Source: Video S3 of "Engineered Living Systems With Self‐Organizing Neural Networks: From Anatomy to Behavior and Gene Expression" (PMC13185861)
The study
The authors excise ectoderm (animal caps) from late blastula Xenopus laevis embryos, which heals into a small mucociliary construct called a biobot. Multiciliated cells on its outer surface act as the motor effectors. To make a neurobot, they place clumps of neural precursor cells inside the cap before it closes. They compare the shape, behaviour and gene expression of neurobots and biobots.

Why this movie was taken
It is an example from the recordings of spontaneous behaviour, in which bots were filmed in small 8-well plates for 30 min without stimulation. It shows one neurobot in a single-panel colour view with no fluorescent marker described. No drug treatment is mentioned for this clip. The bot's age, frame interval, playback speed and whether the clip covers the whole recording are not stated. There is no printed clock or scale bar; the paper gives an average bot radius of about 0.4 mm.

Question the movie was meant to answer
What does a single neurobot do when left undisturbed in its well, and do its position, orientation and visible outline change over time?

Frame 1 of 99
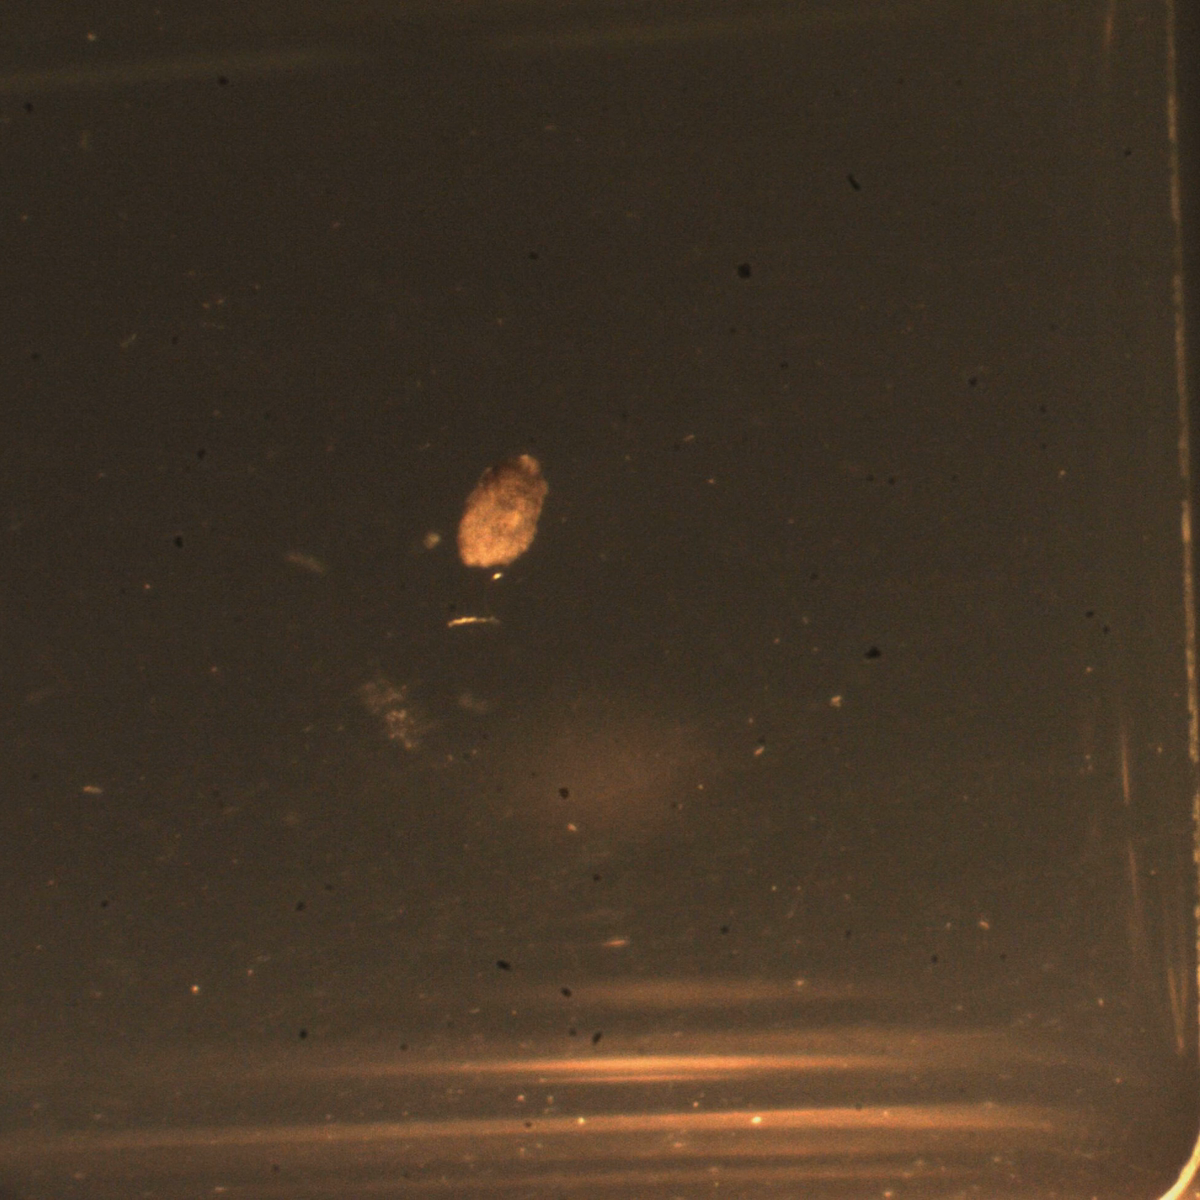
A neurobot is a closed piece of frog embryonic ectoderm with neural precursor cells sealed inside. Its skin-like surface carries multiciliated cells among mucus-secreting and other epithelial cells. In Xenopus epidermis each multiciliated cell beats a tuft of cilia in a set direction, dragging fluid along the surface. On a free body, that push is returned as thrust. Where ciliated cells sit, how their beats align and the body's shape together decide whether the bot travels straight, circles, spins or stalls. The implanted neurons could alter this by signalling to surface cells, or indirectly by changing the bot's shape and cell composition; one undisturbed bot cannot separate these.

Here the tissue has closed into a compact, opaque ovoid, roughly one and a half times longer than wide, with a slightly bumpy margin, a small knob at one end and a darker patch beside it. The patch may be pigmented ectoderm, since animal-cap cells inherit maternal pigment, or simply shading. The bot lies in open medium away from the visible walls, so nothing obvious obstructs it. Individual cilia and the internal neurons are not resolved, and one still cannot show whether it is swimming. The knobbed end gives a landmark for separating rotation from travel; it should not yet be called front or back.

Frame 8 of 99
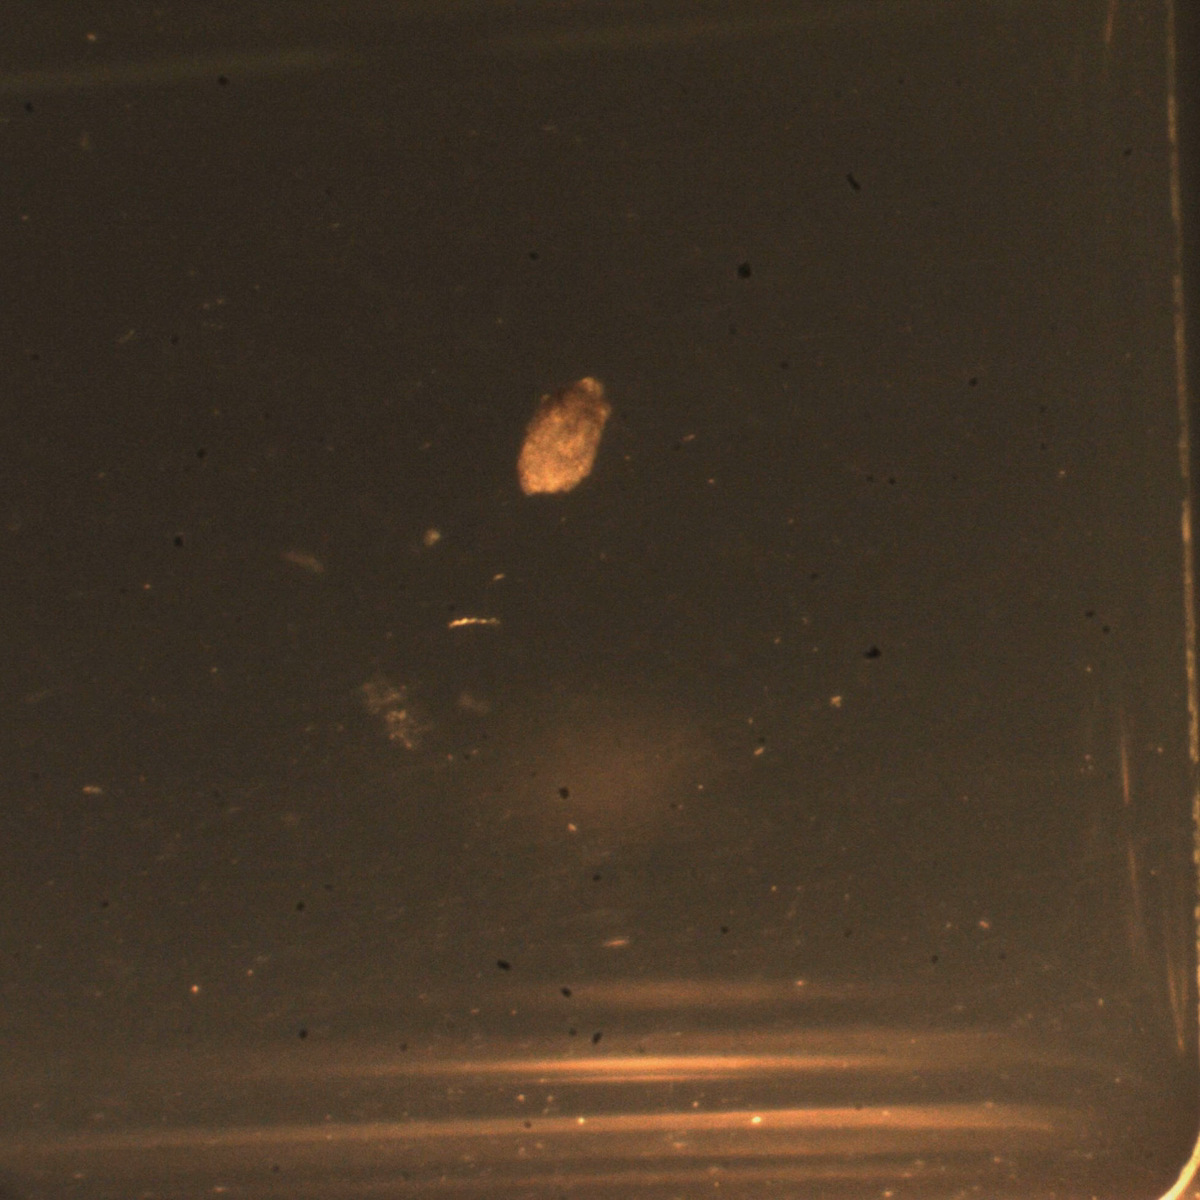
The neurobot is swimming: its surface cilia deliver net thrust roughly along the long axis, with the knobbed end leading. It has advanced about three quarters of a body length, while particles in the well, including those just behind its starting point, stay almost where they were. That argues against movement of the plate, and against bulk drift of the medium unless the particles are stuck to the plastic. The long axis keeps nearly the same heading, so turning forces are probably close to balanced across the body, although the path runs about 10 degrees oblique to that axis, as a modest left-right asymmetry in thrust could produce.

The pace looks uneven, but the first three frames repeat one image, and after them full steps of just under a fifth of a body length alternate with half-length ones at frames 4 and 7. Irregular frame spacing therefore probably explains the unevenness, and nothing here shows the cilia speeding up. The outline keeps its length and knob, which fits a stiff body rowed by cilia rather than one propelled by bending. Neural control cannot be inferred from this.

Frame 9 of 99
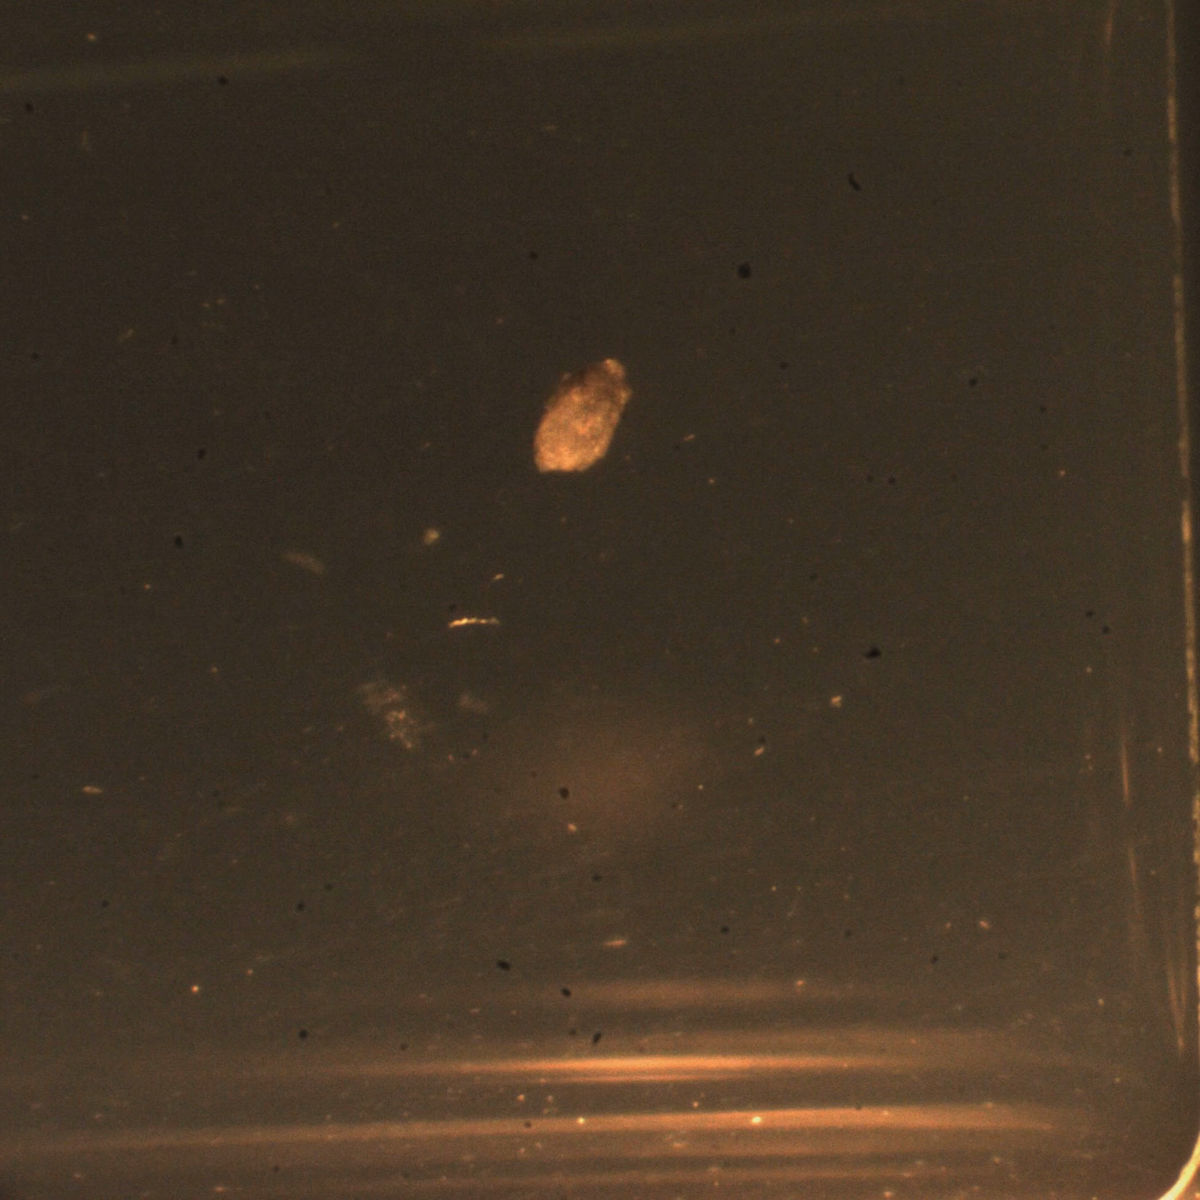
The neurobot keeps swimming knob-first, so its ciliated surface is still producing net forward thrust. It covers about a fifth of a body length in this single step, close to every full step since it was first seen to move, so thrust has stayed steady. Particles nearby hold their positions, which still favours self-propulsion over drift.

The path remains oblique to the long axis, and the body now seems to swing a few degrees toward its direction of travel: the knobbed end shifts further sideways than the rear. A small torque from stronger or better-aligned cilia on one flank could do this, as could uneven drag on an asymmetric body. The turn is small enough to need confirmation in later frames.

The knob, dark patch and blunt rear keep their arrangement, so there is no clear sign of rolling about the long axis or of tissue bending. Whether the internal neurons influence the cilia remains untested here.

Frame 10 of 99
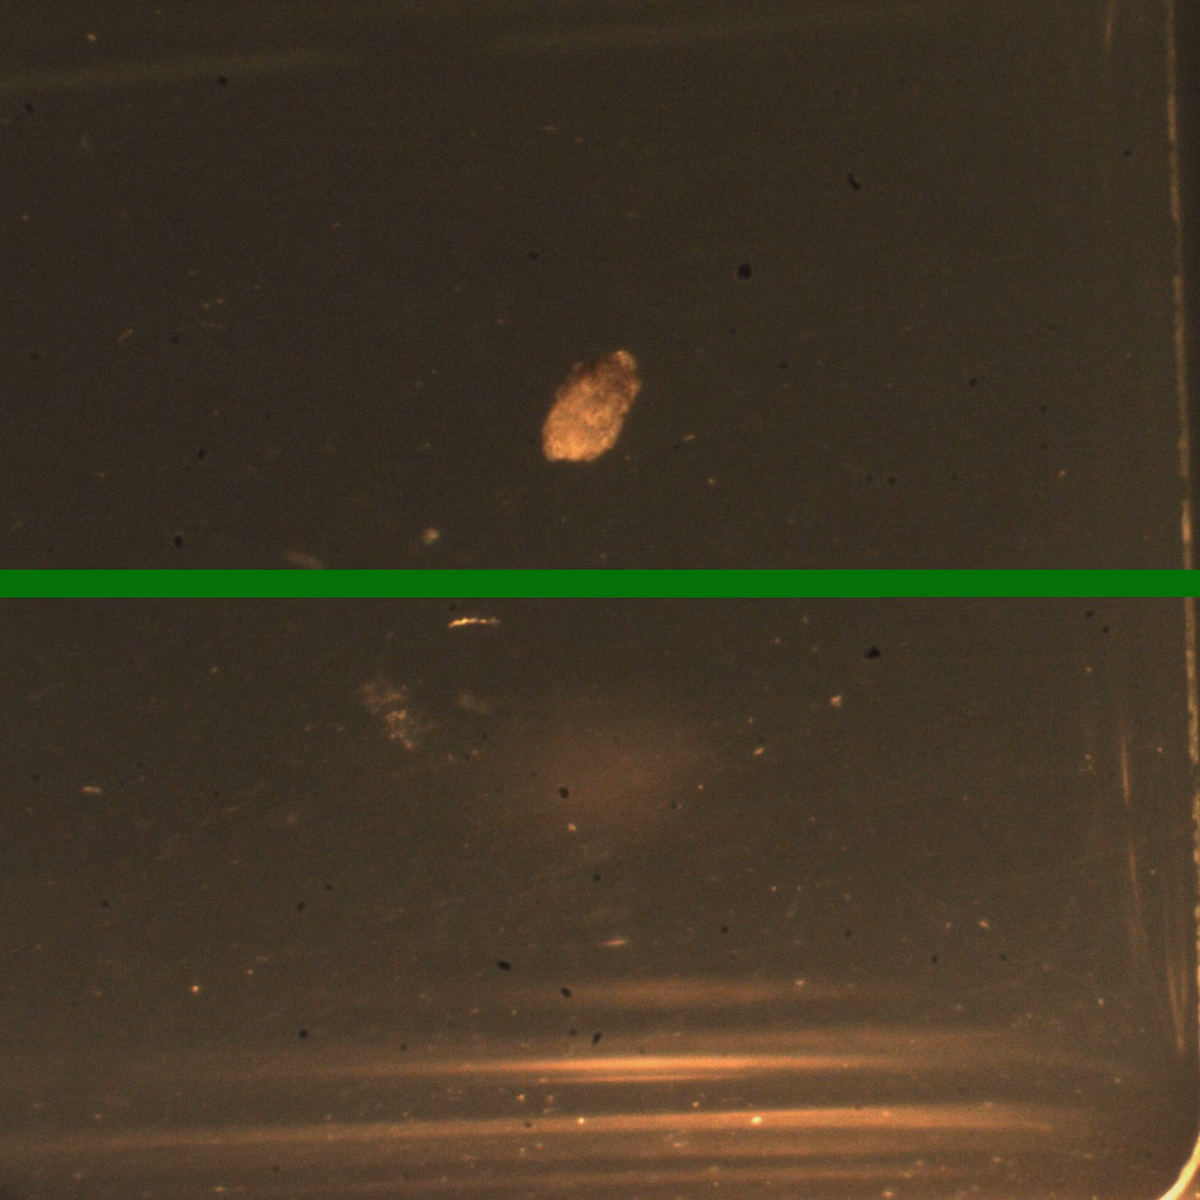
The neurobot keeps swimming knob-first, so its surface cilia still provide net thrust. It covers only about a tenth of a body length, half the previous step, but equally short steps came at frames 4 and 7, so every third step is halved. That regular pattern points to uneven frame sampling rather than a change in the cilia. Xenopus epidermal cilia beat at about 20-30 Hz [PMC7616087], so a stretch of swimming normally averages over many strokes, and nothing in the biology predicts such a regular stutter. The uncovered particles hold their positions; the horizontal band is an image artefact that does not touch the bot.

Travel remains oblique to the long axis, so the thrust asymmetry probably persists. Any further swing of the knobbed end is only a degree or two, too little to confirm the turn suggested at frame 9. The knob, dark patch and blunt rear keep their arrangement, again consistent with a stiff body carried by its cilia.

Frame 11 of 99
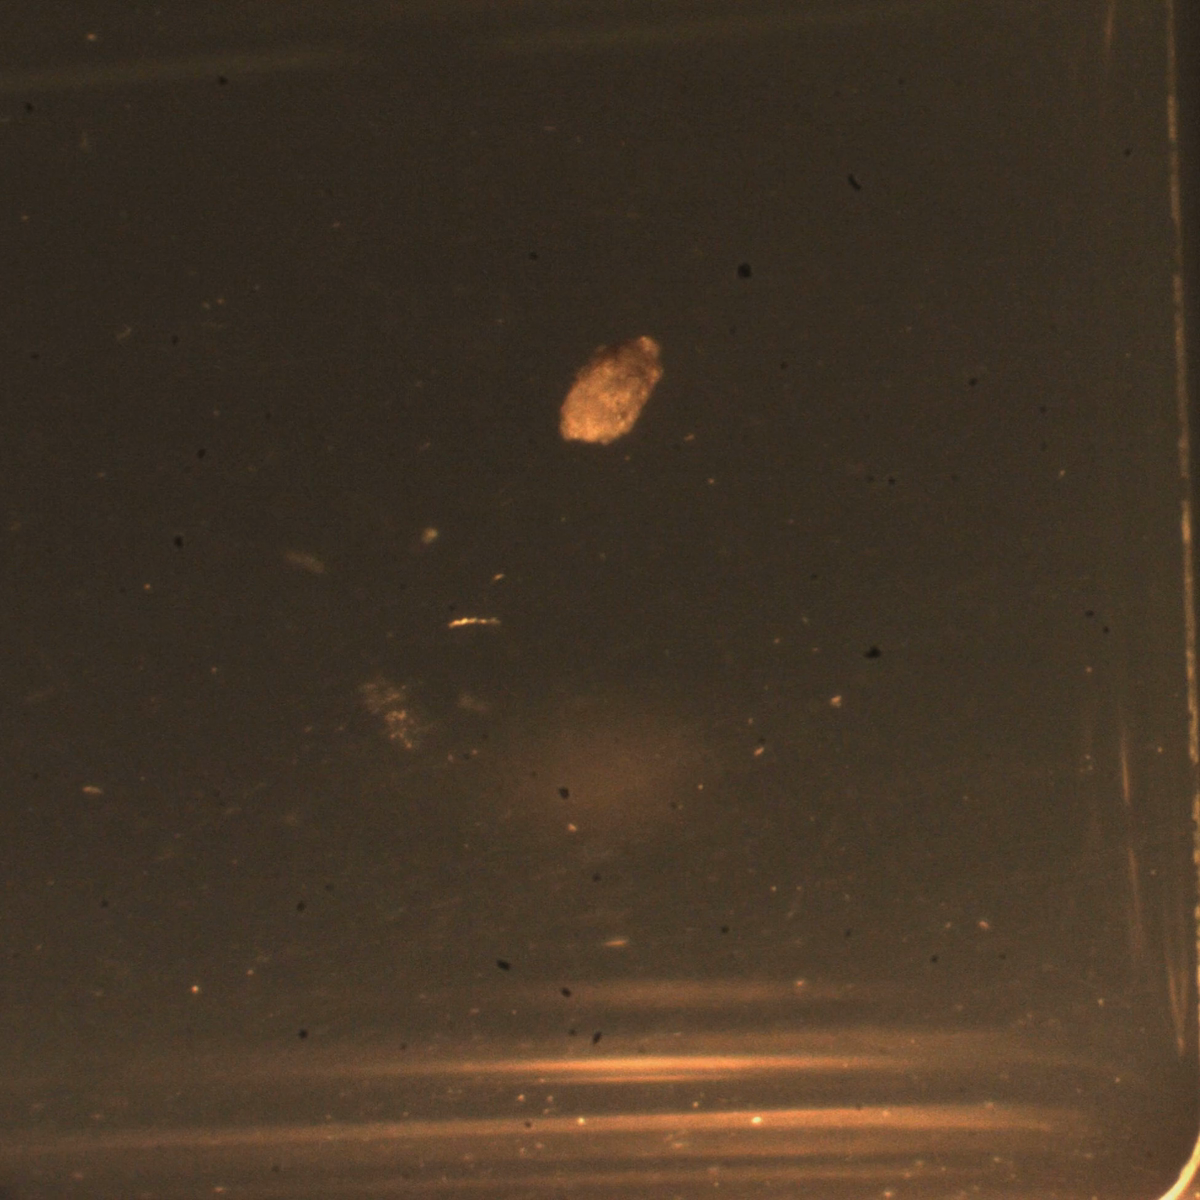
The neurobot's cilia again drive it knob-first over about a fifth of a body length, a normal full step, so its thrust is steady and the short step at frame 10 reflects uneven sampling.

The turn suspected at frame 9 gains support, because the knobbed end again moves further sideways than the rear and the long axis rotates about five degrees in the same sense, toward the direction of travel. Repeated small turns the same way suggest a persistent torque, probably from uneven ciliary thrust between the flanks or asymmetric drag, and would gradually curve the path. The body still travels obliquely to its axis and keeps its outline.

Particles this motionless, even beside the bot, may be stuck to the plate, so they exclude plate movement better than drift of the medium.

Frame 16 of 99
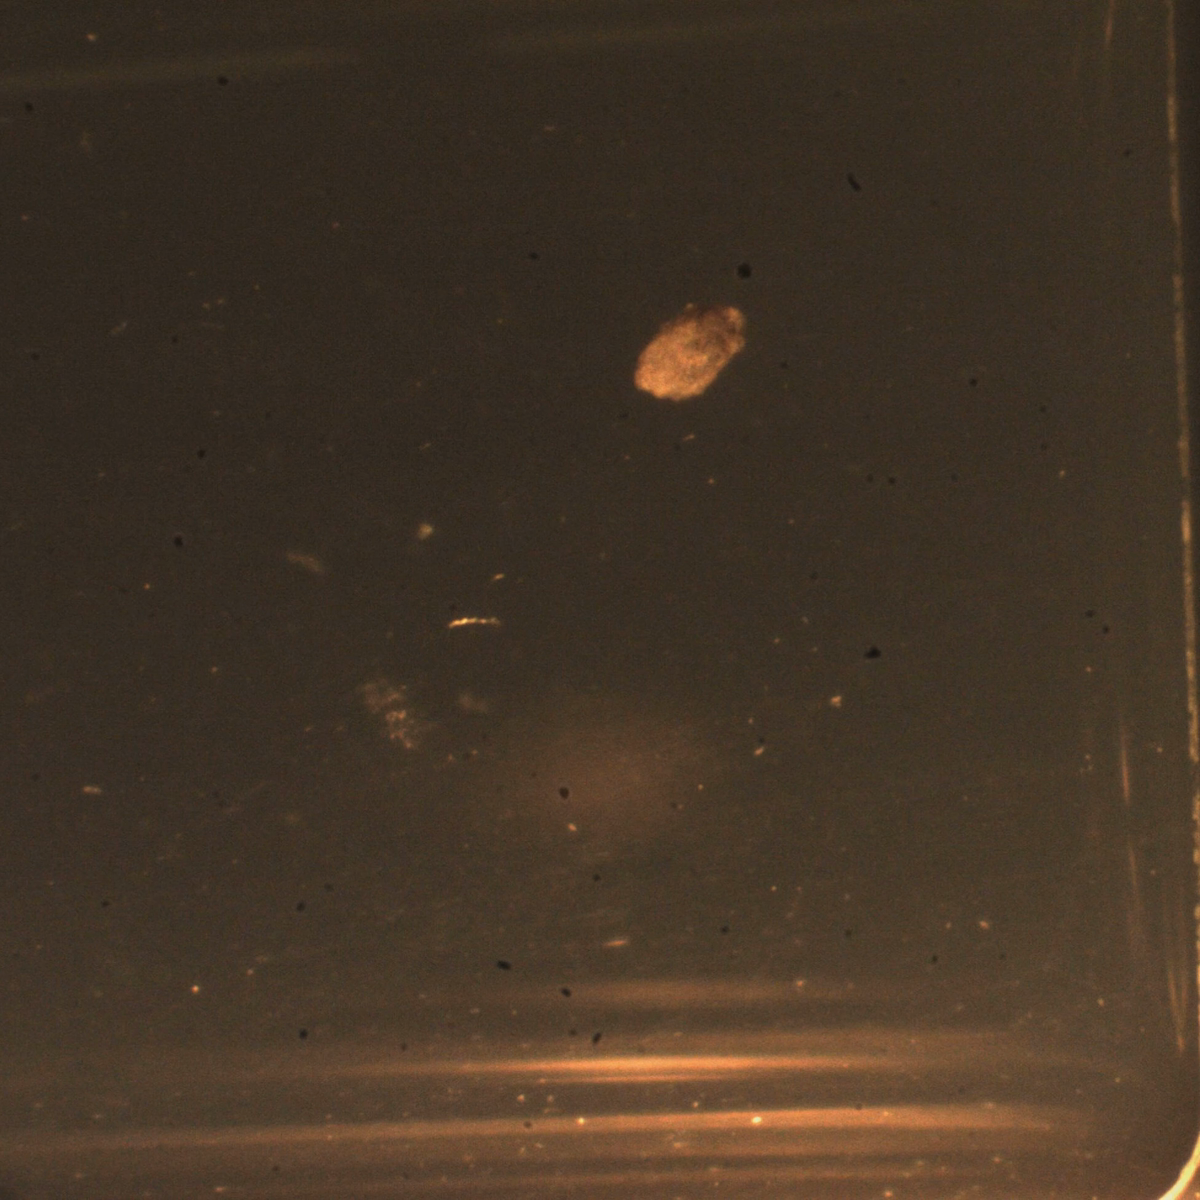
The neurobot is swimming along a curve: its cilia supply both forward thrust and a persistent turning force. Over five steps it travels about 0.7 body length knob-first, while the long axis swings roughly 13 degrees in the same sense as before. The direction of travel bends the same way by about twice as much, so the body is not simply aligning with a straight path. Possibly the cilia on the outer flank, where the dark patch lies, push harder or are better aligned, though an asymmetric body could turn even with balanced beating.

One loose particle behind the bot creeps only slightly, in a different direction, making bulk drift an unlikely cause of the bot's travel.

Half-length steps recur at frames 13 and 16, so the three-frame sampling pattern continues and the cilia show no sign of stuttering. The outline stays essentially constant, with no visible bending. Neural influence remains unresolved.

